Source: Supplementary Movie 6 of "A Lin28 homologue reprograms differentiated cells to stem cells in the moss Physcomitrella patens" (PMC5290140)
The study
The authors change the expression of PpCSP1, which shares conserved domains with mammalian Lin28, and delete it with three related genes. They test what these genes do when differentiated leaf cells become chloronema apical stem cells, and in ordinary growth.

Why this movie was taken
It compares uncut, growing protonemata (filaments that grow by division of an apical stem cell) between lines. Three panels, labelled in the frames: left, wild type; middle, nPpCSP1-Citrine-nosT (line #136), in which PpCSP1 is fused to Citrine and a nos terminator separates the coding region from its own 3'-UTR; right, ppcsp1 ppcsp2 ppcsp3 ppcsp4 (line #29), the quadruple deletion mutant. The images appear to be transmitted light only, with no fluorescence shown. Protonemata were grown on BCDAT medium in glass-bottom dishes for 5-7 days before filming. The printed clock runs from 00:00:00 to 23:15:00 over 94 frames, about 15 min apart. Scale bar in the left panel, apparently 50 µm (small print).

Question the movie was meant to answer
How do protonema growth and the duration of cell cycles compare among the three lines?

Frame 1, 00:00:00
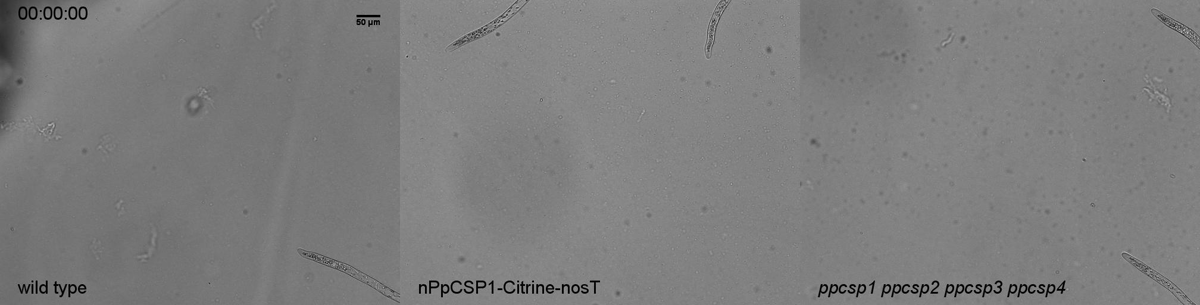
Each filament is a moss protonema, a single row of cells extended by the apical stem cell at its end. From other work, this cell grows by tip growth: actin-guided vesicles deliver wall and membrane material to the apex while turgor stretches the soft new wall. It then divides crosswise, renewing itself and leaving a subapical cell that may later branch. Filament advance therefore reports tip growth, and the interval between successive cross walls at the apex reports the cell cycle.

The experiment asks whether PpCSP1, a cold-shock domain protein likely to bind RNA, sets either rate in undisturbed filaments. Separating its coding region from its own 3'-UTR probably relieves post-transcriptional control and raises protein levels, while the quadruple mutant tests loss of PpCSP1 and its three relatives. Without fluorescence, protein abundance cannot be read here.

At the start, one apical cell is in view in wild type and two in each of the other lines, all with intact, tapered tips. In the wild-type cell, dark granules, mostly chloroplasts, fill the shank but thin out toward a clearer apex, the polarized layout expected of a tip-growing cell. All three lines can evidently form normal-looking apical cells; their growth and division rates cannot yet be judged.

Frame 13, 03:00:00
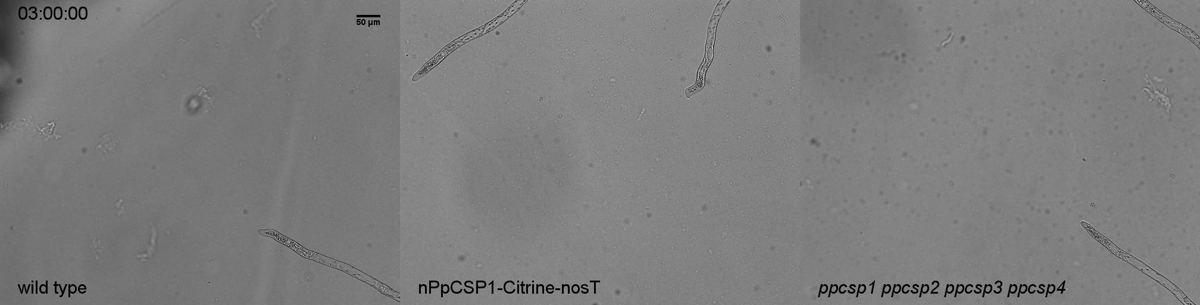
Apical cells in all three lines extend by tip growth at similar speeds while also dividing. Over three hours the wild-type apex, the straighter PpCSP1-Citrine apex and one quadruple-mutant apex each advance roughly 90-110 µm; the other mutant tip grows out of view. These rates exceed even the roughly 20 µm/h reported for caulonema, against about 6 µm/h for chloronema (PMC6482432), so these are probably caulonema-like cells.

In the wild-type cell a chloroplast-free zone opens behind the dense cytoplasm around 01:30, probably the nucleus in mitosis, and a faint cross wall is left there by about 02:45. The tip slows from nearly 40 to 20-25 µm/h meanwhile. The bent PpCSP1-Citrine cell opens a similar zone at 01:15-01:30, and the straighter one has a new oblique wall by about 02:00. The mutant's zone opens only at about 03:00. One division each cannot give a cycle length.

The bent PpCSP1-Citrine tip turns sharply after about 01:30, just as it divides, then keeps elongating: its growth site has shifted sideways, perhaps while secretion was weakened or on meeting an obstacle. The straight neighbour argues against a general polarity defect. Neither altered PpCSP1 nor loss of four genes visibly blocks growth.

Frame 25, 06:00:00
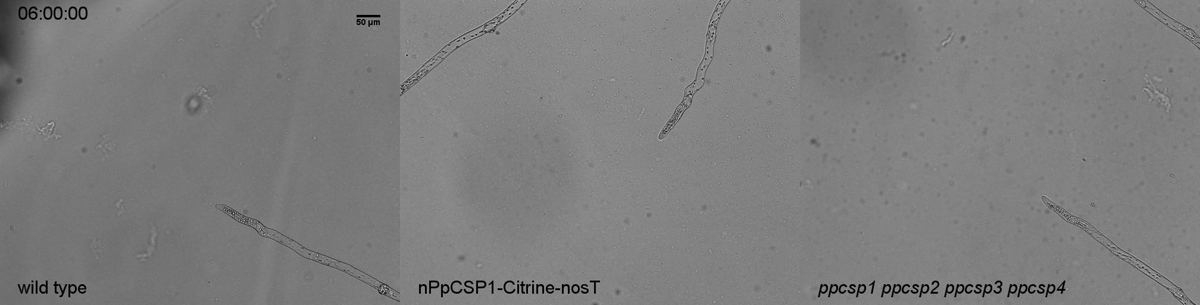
The apical cells of all three lines keep elongating at similar rates, and the mutant completes a division. The wild-type, remaining PpCSP1-Citrine and quadruple-mutant apices each add roughly 95-110 µm in three hours; the straighter PpCSP1-Citrine tip leaves view.

In the mutant the chloroplast-free zone of 03:00-03:15 closes and a faint wall stands at that site by about 04:15; its tip slowed from nearly 40 to about 26 µm/h as the zone opened, as the wild-type tip did during its own division. The wild-type wall becomes a clear transverse line by 03:15. Towards 06:00 the wild-type and PpCSP1-Citrine cells each open another clear zone, about 4.5 h after their first, so both are probably entering the next mitosis.

The slowed wild-type apex swerves sideways around 03:30, then turns back by about 04:30, probably because its vesicle-delivery site shifted across the dome. The kink stays fixed while the tip moves on, direct evidence that only the apex expands. Since wild type also kinks, the earlier PpCSP1-Citrine turn need not reflect altered PpCSP1. Farther back, beside an older wall of the wild-type filament, a compact rounded structure becomes distinct from about 04:15-04:30, probably a side-branch initial on a subapical cell.

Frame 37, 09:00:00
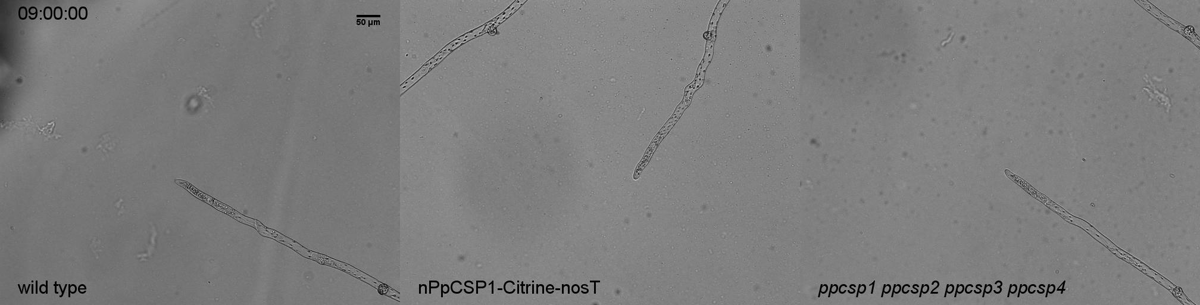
The apical cells of all three lines divide in or around this interval. In wild type a new cross wall forms at the old kink, is faint at 06:45, and becomes distinct by 07:15-07:30, leaving a subapical cell behind. It lies obliquely, as caulonema walls often do (PMC9807217), though the bend may also have tilted the phragmoplast building it. This follows the previous wall, first faint near 02:45, by about 4 h, and the two clear mitotic zones by nearly 4.5 h. The bent PpCSP1-Citrine cell passes its second mitosis near 06:00, about 4.5 h after its first, although its wall is hidden among chloroplasts. The mutant's clear zone returns near 08:00, about 5 h after the last, and a wall is visible by about 09:00.

Each tip slows briefly at these times, from about 40 to 21-28 µm/h in wild type and PpCSP1-Citrine, and from 35 to 25 µm/h in the mutant, then recovers. Tip growth is probably held back during mitosis, perhaps because the division apparatus competes for cytoskeleton or vesicles. Total growth stays similar, about 95-105 µm per tip.

Compact rounded outgrowths become conspicuous on older parts of filaments in both altered lines, around 07:00-07:30 on the growing PpCSP1-Citrine filament and 07:00-08:00 on both mutant filaments. They are probably side-branch initials, so subapical cells can start branching without the four genes.

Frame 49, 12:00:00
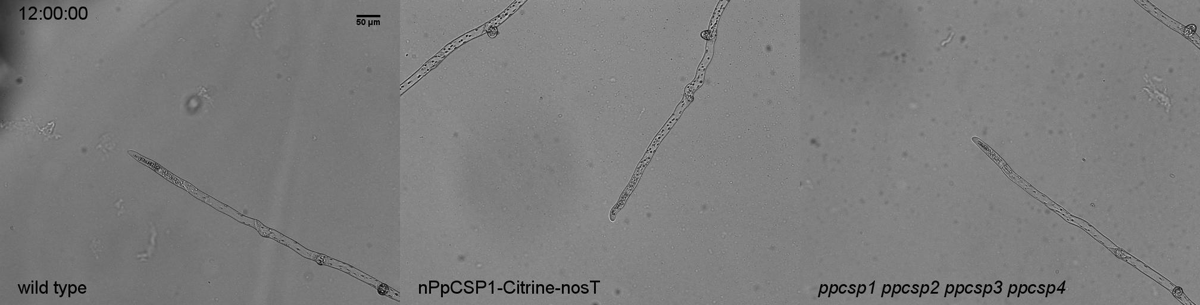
Side-branch formation is progressing toward the apex in all three lines while their tips keep extending and dividing. A second compact initial becomes distinct on each followed filament, on the apical side of the earlier one: around 09:15-10:00 in wild type, 11:00 in the quadruple mutant and 11:45-12:00 in PpCSP1-Citrine. Each sits just behind a cross-wall site, at the apical end of a subapical cell, and before the wild-type one bulges granular cytoplasm gathers there. Successive subapical cells are therefore branching in order of age, a program that persists without the four genes. The initials lie about 145 µm from their predecessors in every line, close to one cell length.

The next mitosis probably falls at about 10:45 in wild type and 10:30 in PpCSP1-Citrine, when a chloroplast-free zone opens in each apical cell; the PpCSP1-Citrine tip slows from 39 to 28 µm/h. Both come 4.5-5 h after the previous one. At 12:00 a faint oblique line at the wild-type site is probably its new wall. The mutant, which divided about 08:00, shows no further division yet.

Growth over three hours is about 115 µm in wild type and 100 µm in the other lines, a small difference with one tip each. In wild type, chloroplast-rich cytoplasm stays near the tip as the paler, probably vacuolar zone lengthens behind.

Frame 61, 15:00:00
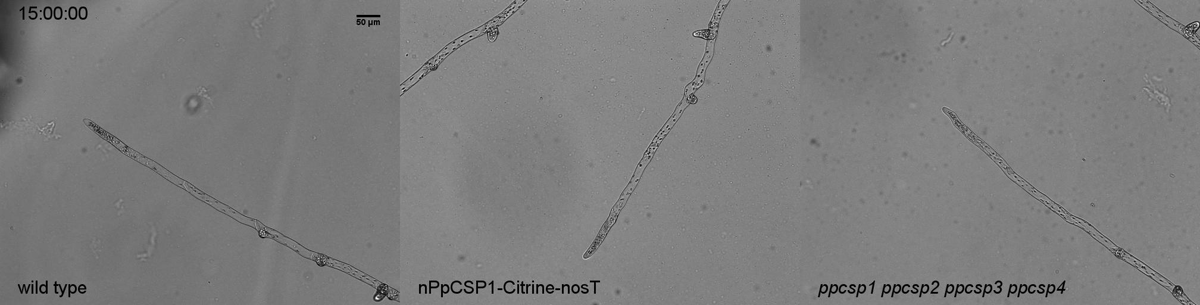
All three apical cells pass through another division. The faint oblique wild-type line of 12:00 sharpens by 12:15-12:30 and stays fixed to the shank while the tip moves on, as a cross wall should. A new chloroplast-free zone then opens in the wild-type cell at 15:00, about 4.25 h after the last. The PpCSP1-Citrine zone opens at 14:30-14:45, also about 4 h after its last. The mutant's opens at about 13:00, near 5 h after its last, and a wall follows by about 14:15. The cell cycle is thus visible in each line, as a clear zone, a brief slowing of the tip (to 32, 27 and 23 µm/h respectively) and then, where readable, a wall.

Around 13:00-13:30 a third wild-type initial bulges at the old kink, just behind the wall first seen at 06:45. That subapical cell took about 6.5 h from birth to visible branching. A new initial also appears on the other PpCSP1-Citrine filament. Older initials in both wild type and PpCSP1-Citrine elongate into short side filaments from about 13:00, supporting the branch interpretation.

The tips advance about 115-120 µm in wild type, 95-100 µm in PpCSP1-Citrine and 90 µm in the quadruple mutant. The modest wild-type lead persists, but one tip per line cannot establish a genotype effect.

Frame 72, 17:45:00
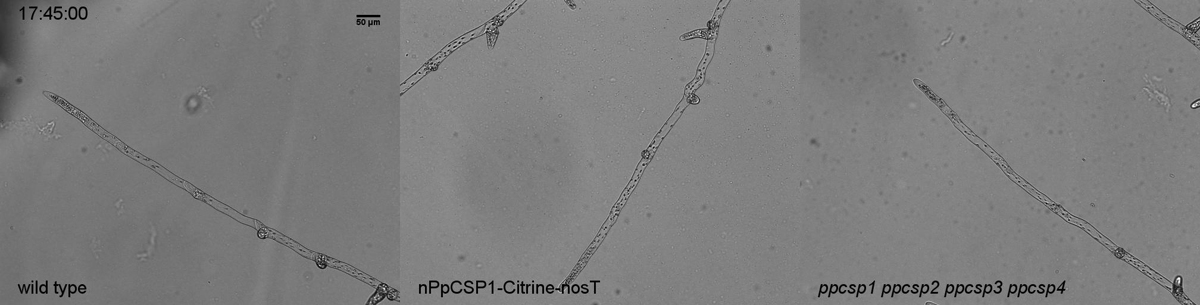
The wild-type apical cell completes the division begun near 15:00: a cross wall is visible by 16:30-16:45 at the site of the clear zone, about 4.5 h after the wall of 12:00. In PpCSP1-Citrine a faint oblique line marks its own new wall from about 16:00. The mutant opens its next clear zone at 17:30-17:45, 4.5-4.75 h after the last, and its tip slows to about 25 µm/h.

Side-branch formation advances by about one more position in all three lines. A new initial becomes distinct on PpCSP1-Citrine around 16:15-16:45, and a fainter one on the quadruple mutant around 16:15-16:30. In wild type the next emerges near 17:15-17:30, about 165 µm farther toward the apex and just behind the 12:00 wall, so that cell took a little over 5 h to branch.

Older initials in each line lengthen into short filaments, so the branch cells have established tip growth of their own, even without the four genes. At the oldest PpCSP1-Citrine node a second compact body swells beside the elongating branch from about 15:00-16:00.

Main tips advance roughly 100 µm (wild type), 75 µm (PpCSP1-Citrine, tip partly hidden by its label) and 85 µm (mutant). In the wild-type cell, chloroplasts spread along a longer zone behind the clear cap.

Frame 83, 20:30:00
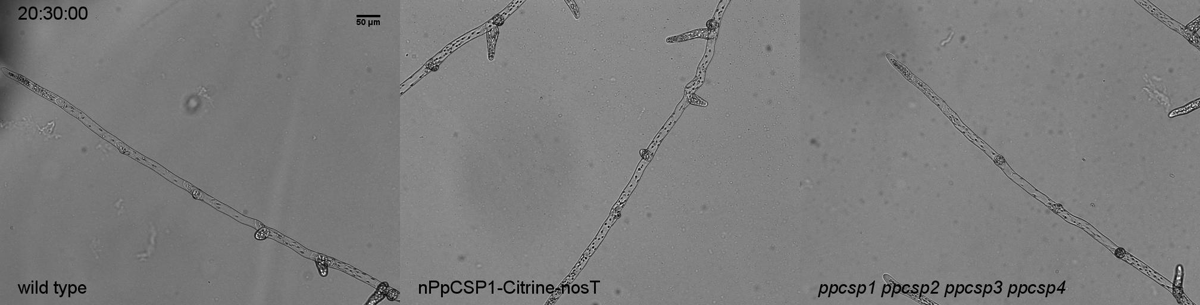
Side branching moves up another position in all three lines, again one cell closer to the tip. The new initials become distinct around 19:45-20:00 in PpCSP1-Citrine and 19:30-20:30 in the quadruple mutant, roughly 3.5-4 h after their predecessors and about 140-165 µm beyond them. In wild type a slight bulge appears by 20:00-20:30, about 180 µm beyond the last initial. It lies just behind the cross wall first seen at 16:30, on the newest subapical cell, and comes under 4 h after that wall. Branching has therefore begun sooner after division than in the older cells, which took 5-6.5 h.

The wild-type apical cell divides again. A large chloroplast-free zone opens at 19:00-19:15, about 4 h after the last, and a curved cross wall shows at its site by 20:30. In the mutant a wall stands by about 18:45 where its clear zone was at 17:45. The PpCSP1-Citrine apical cell can no longer be read for division.

Older branches lengthen as tapered filaments in every line, mutant included, so their tip growth is sustained. The wild-type main tip advances about 100 µm (35 µm/h) and the mutant's about 80 µm (28 µm/h), keeping the modest wild-type lead. The PpCSP1-Citrine tip leaves view, ending its rate measurement.

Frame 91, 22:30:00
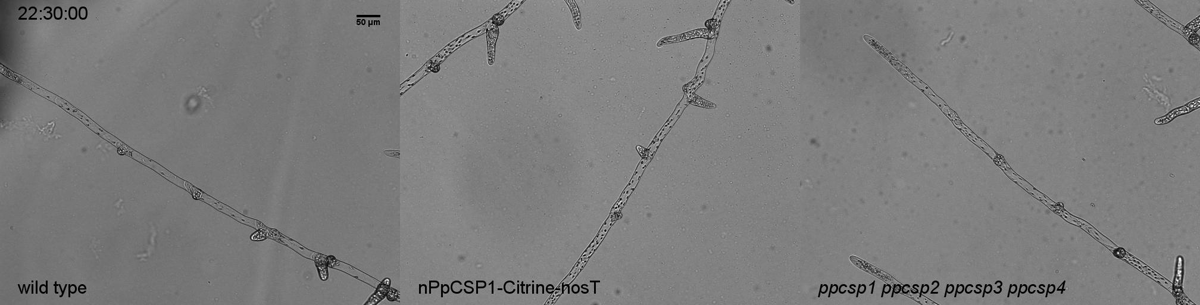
Branches mature and tips keep advancing in all three lines, and the mutant shows it can match wild-type speed. A second quadruple-mutant apex, rounded with a clear cap and chloroplast-rich cytoplasm behind, advances about 75-80 µm in two hours (nearly 40 µm/h). The main mutant tip adds about 60 µm (30 µm/h), but it divides meanwhile: a chloroplast-free zone opens at 21:45-22:15, a little over 4 h after the last, and the tip slows from about 34 to 23 µm/h. The earlier wild-type lead probably reflects variation between filaments rather than gene loss. The wild-type tip leaves view, its newest cross wall sharp and fixed by 21:15.

About 125 µm beyond the newest mutant initial an oblique boundary sharpens around 21:30. It lies some 35 µm behind the wall laid down near 18:45, so it is more likely the edge of cytoplasm gathering near the apical end of that subapical cell, possibly before branching, than a new wall.

The slight wild-type bulge of 20:30 is now a distinct initial. The third initials of wild type and PpCSP1-Citrine have begun to elongate, roughly 7 and 5 h after appearing. A second compact body swells beside the elongated branch at one more wild-type node. The mutant's 11:00 initial remains compact, perhaps delayed or growing along the viewing axis; other mutant branches have lengthened, so outgrowth is not generally blocked.

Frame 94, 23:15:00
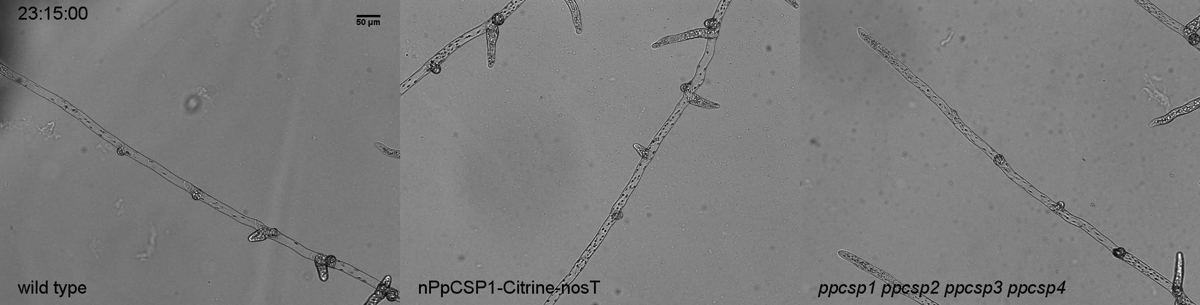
The main apices keep extending by tip growth to the end, at rates that do not separate wild type from the quadruple mutant. A newly arrived wild-type apex curves as it enters, with chloroplasts following its clear cap, and adds roughly 25-30 µm in 45 min (about 37 µm/h). The second mutant apex matches it at 35-37 µm/h; the main one, which has just divided, recovers only to about 25-27 µm/h.

Side branches grow more slowly: those in wild type and PpCSP1-Citrine add about 4-9 µm, and two mutant ones about 9-14 µm. In other work, young branches are often slow, chloroplast-rich chloronemata, which these may be. On the newest mutant subapical cell a bulge appears by 22:45-23:00, just behind the wall laid down near 18:45, so this cell starts to branch about 5 h after its division began.

Overall, undisturbed protonemata keep extending, dividing and branching in sequence in all three lines, so neither altered PpCSP1 nor loss of all four genes grossly disrupts ordinary growth. Successive apical divisions recur about every 4.4 h in wild type and PpCSP1-Citrine and about every 4.7 h in the mutant. With one filament timed per line, that small difference cannot be assigned to genotype.

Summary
Moss protonemata grow by two linked processes: the apical stem cell extends at its tip and divides crosswise, and the subapical cells it leaves behind later branch. In all three lines the apex kept a clear cap with chloroplast-rich cytoplasm following it, while the older shank paled, probably as vacuoles enlarged. Tips advanced at about 30-37 µm/h. Growth direction could shift and recover, as in the wild-type kink at 03:30-04:30, which stayed fixed as the tip moved on.

Each division showed as a chloroplast-free zone in the apical cell, probably mitosis, with a wall visible at the same site about 1-1.5 h later wherever it could be read. The zones fell near 01:30, 05:45-06:00, 10:45, 15:00 and 19:00-19:15 in wild type; 01:15-01:30, 06:00, 10:30 and 14:30-14:45 in PpCSP1-Citrine; and 03:00, 08:00, 13:00, 17:45 and 22:00 in the mutant. Compact side-branch initials appeared by about 04:15-08:00, then one position at a time toward the apex, 135-180 µm apart and every 3-5.5 h. From about 13:00 older initials lengthened into short filaments, in the quadruple mutant too. The main wild-type and PpCSP1-Citrine tips left view late; both mutant apices were still growing at 23:15.

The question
Growth looks comparable: from 00:00 to 15:00 the followed tips averaged about 35 (wild type), 34 (PpCSP1-Citrine) and 33 µm/h (mutant). A later wild-type lead (about 36 against 30 µm/h, 15:00 to 20:30) is weakened by a second mutant tip reaching 35-40 µm/h after 20:30. Cell cycles can be timed directly in all three: they average about 4.4 h in wild type (four cycles, about 4-5 h), 4.4 h in PpCSP1-Citrine (three, about 4-4.5 h) and 4.7 h in the mutant (four, about 4.25-5 h). Frames are 15 min apart and some zones are faint, so single intervals are uncertain by roughly half an hour. No gross effect is seen; with one timed filament per line, a slightly longer mutant cycle can be neither established nor excluded.

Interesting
1. Tips slow briefly at most divisions, in all three lines: for example from about 40 to 21-28 µm/h in wild type and PpCSP1-Citrine near 06:00, and from 33-39 to 23-26 µm/h at each mutant division. Mitosis and tip growth may compete for the cytoskeleton or secretory supply. Confidence is moderate to high for the timing, low for the cause. Imaging microtubules, actin and vesicle markers through mitosis would test it.

2. The delay from division to branching is not fixed. From mitosis to a visible bulge it fell from about 7.5-8 h to 5 h in wild type and mutant, but stayed near 5-6 h in PpCSP1-Citrine. The distance behind the tip also fell, from about 370-385 to 260-300 µm in the first two, so neither a fixed time nor a fixed distance suffices; filament age or filming conditions may matter. Confidence is moderate. Labelled nuclei in many filaments under constant light would test it.

3. Initials differ in how long they stay compact, and a node can make more than one. The mutant's 11:00 initial is still rounded at 23:15, whereas wild type's 09:15-10:00 one began lengthening near 18:00; growth along the viewing axis could mimic this. Second rounded bodies arise beside elongated branches in wild type, PpCSP1-Citrine and a mutant node, so branching need not exhaust a subapical cell's competence. Confidence is low to moderate. Three-dimensional imaging with nuclear and wall markers would show whether each arises by a new division.

